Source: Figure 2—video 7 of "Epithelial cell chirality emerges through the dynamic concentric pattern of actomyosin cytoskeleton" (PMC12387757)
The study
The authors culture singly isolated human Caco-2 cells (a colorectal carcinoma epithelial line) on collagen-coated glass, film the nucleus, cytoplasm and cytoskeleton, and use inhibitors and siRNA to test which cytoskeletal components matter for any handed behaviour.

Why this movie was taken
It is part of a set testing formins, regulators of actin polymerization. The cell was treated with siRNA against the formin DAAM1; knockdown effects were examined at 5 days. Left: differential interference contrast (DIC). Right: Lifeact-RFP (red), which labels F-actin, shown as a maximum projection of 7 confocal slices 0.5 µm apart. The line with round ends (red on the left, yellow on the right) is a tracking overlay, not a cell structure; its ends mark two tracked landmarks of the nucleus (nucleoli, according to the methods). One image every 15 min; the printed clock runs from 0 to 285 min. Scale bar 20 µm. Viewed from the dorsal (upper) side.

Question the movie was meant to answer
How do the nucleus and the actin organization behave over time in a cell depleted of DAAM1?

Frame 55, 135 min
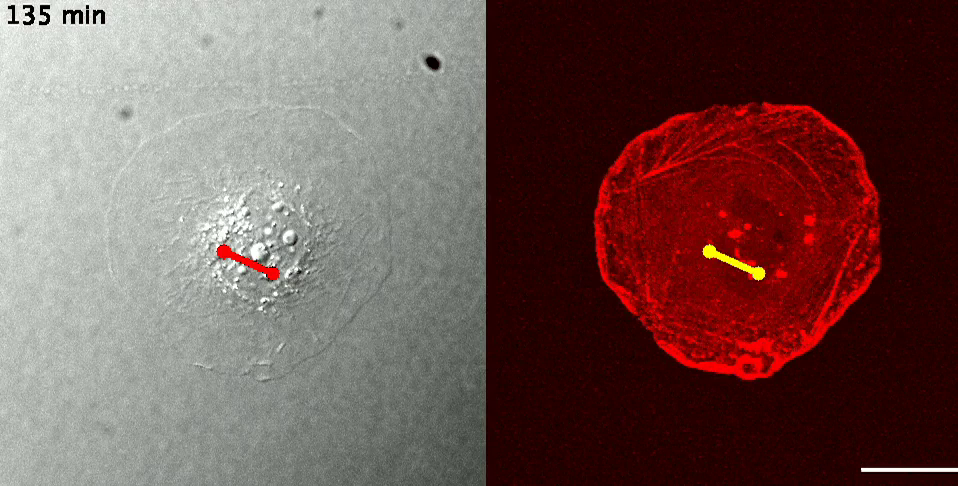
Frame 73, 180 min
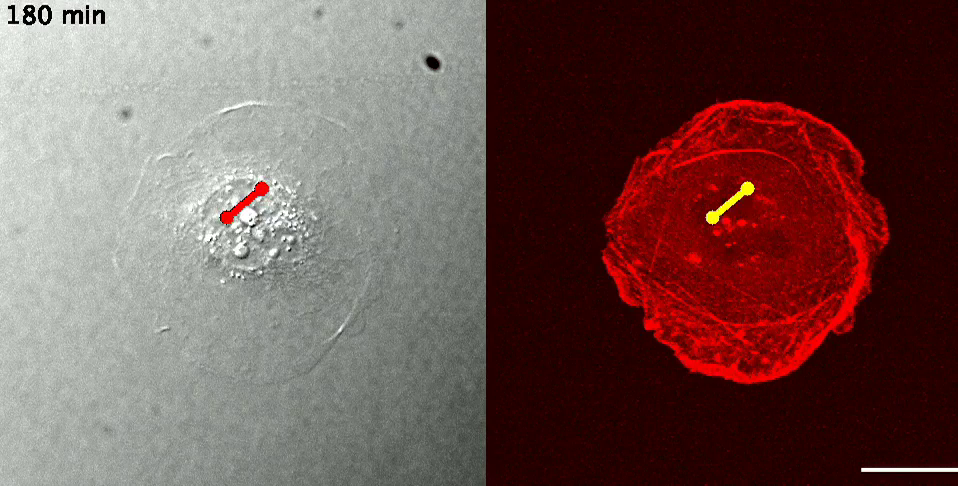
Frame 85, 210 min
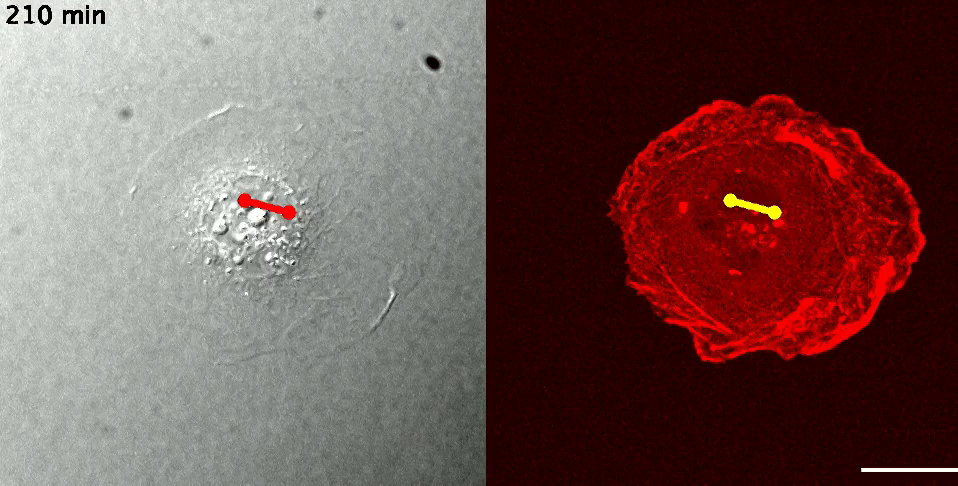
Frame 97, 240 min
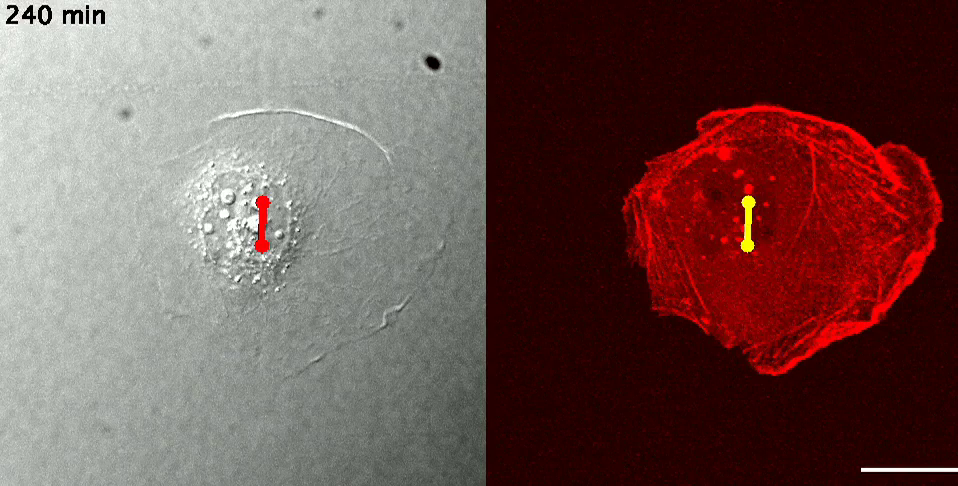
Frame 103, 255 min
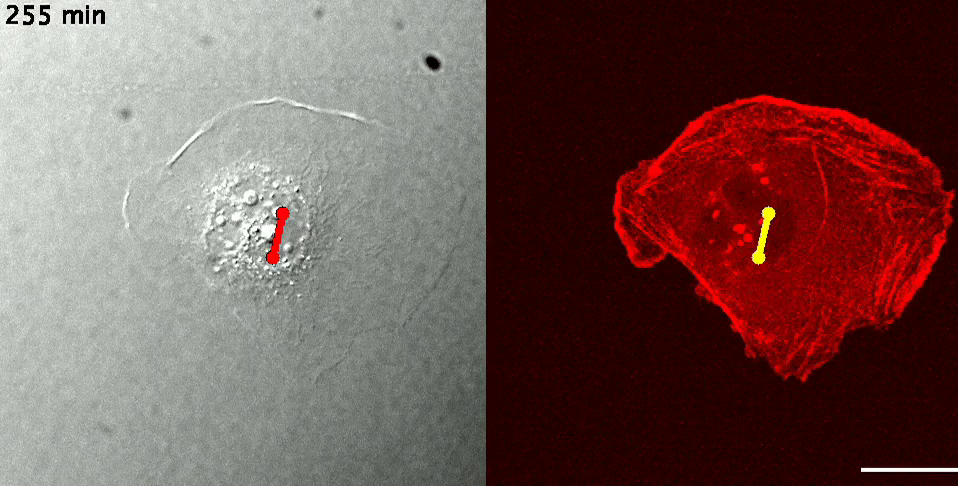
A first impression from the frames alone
The thickest, steepest actin edge seems to travel counterclockwise round the margin while the core turns clockwise. Seen: the densest Lifeact edge, and the crisp DIC edge ridge that partly matches it, lie at the base at 135-150 min, lower right and right at 165-180 min, and right to upper right at 195-225 min. The strongest DIC ridge is then along the top at 240-255 min and partly on the left at 270 min. That order runs opposite to the nucleus, which keeps turning clockwise. Established: cortical protrusion and contraction waves circulate round the edge of many spread cells. Inference: the edge may carry a counter-propagating assembly wave, perhaps a reaction to the inner torque. My earlier notes treated these events as unrelated local remodelling. An early punctate zone (45-90 min) seemed to shift clockwise, and several sites are often active at once, so the direction may be chance.

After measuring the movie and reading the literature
Edge actin flare-ups, not a proven counter-rotating wave
In one human gut-type cell whose nucleus steadily turns clockwise, the average position of the bright edge actin shifts counterclockwise over about two hours, but the images, 15 minutes apart, show several separate edge flare-ups rather than one wave that can be followed.

What could not be tested comes first. Following an edge wave needs images about a minute apart; this file has 20, spaced 15 min. My direction statistic, once the drawn line is masked, also misses the known clockwise rotation inside this very cell (z=-0.96), though it finds it in control, DIAPH2 and vinculin cells. A null result here is therefore weak.

Seen: the nucleus turns clockwise, about 680 degrees in 285 min, and the averaged edge actin shifts from base to right, top and left, net 274 degrees counterclockwise over 135-270 min. Followed as structures, this is not one traveller. In 9 of 10 images two or more sites are bright, new ones arise far away while the lower-right site lasts, and that site creeps only about 35 degrees in two hours. The counterclockwise excess in this window is not significant (p=0.20-0.28), edge velocity has no direction, and the DIC ridge goes net clockwise. Against my reading, some whole-movie tests reach p=0.04-0.05, and slow or faint waves would usually be missed.

A clear counter-wave appears in 0 of 5 other movies. A weak counterclockwise rim bias is positive in 4 of 6 cells including this one; pooled p=0.005, or 0.055 without blebbistatin. It was found post hoc and fades just inside the rim. The proposed cause, reaction to inner torque, is not supported: the bias is strongest in the blebbistatin cell, whose nucleus hardly turns, and absent in 2 of 2 rotating vinculin and SMIFH2 cells. That is one cell per treatment, so it weighs against and does not exclude. Torque and mechanism were not measured.

The simplest account, about 70%, is separate lamellipodial flare-ups, undersampled, in a cell losing its round shape and shifting 0.46 radius. The source paper describes lamellipodia in all directions, shows this knockdown only to 60 min, and plots no edge kinetics. Its velocity profiles fall towards zero outward, with about 2 of 8 curves slightly counterclockwise at the last points; that is flow, not a wave, but it is not against a slight rim bias. Lateral edge waves in spread cells are long known (PMC3914813, opened). What could be new is only a fixed handedness of the rim, and it is not established in these six cells.

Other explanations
1) Weak CCW bias of the outermost actin rim, not a clean wave (about 15%). For: 4 of 6 cells positive (DAAM1 1.4, control 1.9, DIAPH2 1.3, blebbistatin 2.5); pooled z=2.78, p=0.005 (outer 12%) and 3.07, p=0.002 (outer 6%); without blebbistatin 1.92, p=0.055 and 1.73, p=0.084; every other leave-one-out stays at p<0.03. Against: post hoc, band chosen after looking; 2 of 6 absent; DAAM1 outer 6% only z=0.5; the next bands inward lose it (pooled 0.43 at 6-15%, -0.67 at 15-25%). 
2) Counter-propagating wave as reaction to inner torque (about 3%). Against: strongest bias in blebbistatin, whose nucleus turned only 88 deg in 41 images, while the rotating vinculin and SMIFH2 cells (2 of 2) have none. This is one cell per drug, and blebbistatin and SMIFH2 may alter the edge directly, so it weighs against, not excludes. Torque was not measured. 
3) Real lateral wave with direction set by chance (about 7%). For: known in spread cells. Against: jumps; untestable at 15 min. 
4) Tilted bundles crossing the sampled band (about 5%). For: such bundles exist. Against: almost immobile in the paper; my tilt measure was within about 2 SD of zero in 6 of 6 cells and did not order with the bias, though it also failed to register the visible dextral tilt clearly. 
5) DIC shear: DIC ridge strength depends on angle, 6.4 near 90-120 deg versus about 3.5 near 0; explains part of the 'top' ridge, not Lifeact.

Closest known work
Nearest opened: PMC3914813, Formation of Transient Lamellipodia: protrusions travel along the perimeter; lateral waves circle a variety of spreading cells (citing Doebereiner 2006); bulges travel laterally in different directions; a lamellipodium circles a round Drosophila cell after PAK3 depletion. Same: edge activity moving round a spread cell. Left as new: only a possible fixed handedness relative to a turning nucleus, which is not established here. 
PMC12387757 (source, opened): CW nucleus and ring; no account of edge bursts. 
PMC7380942 (search abstract only): RhoGTPase waves in migrating cells. PMC3080874 (search abstract only): circular dorsal ruffle waves. 
Searches found no counter-propagating rim wave, but matched poorly, so absence is weak evidence.

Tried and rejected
Net phase turn with permutation null: dropped, because a clean synthetic wave also gave p=0.25-0.49. Several rim depths, windows and centres tried; the few p=0.04-0.05 values are uncorrected. Radius asymmetry in DAAM1 0.083, p=0.32. Interior control first run with the tracking line included gave DAAM1 z=-1.9; masked it is -0.96, so the earlier pass in this cell was partly the line. Vinculin recomputed without late frames, where a bright spot moves CW. SMIFH2 outlines miss parts of the dim edge. A check returned no output.

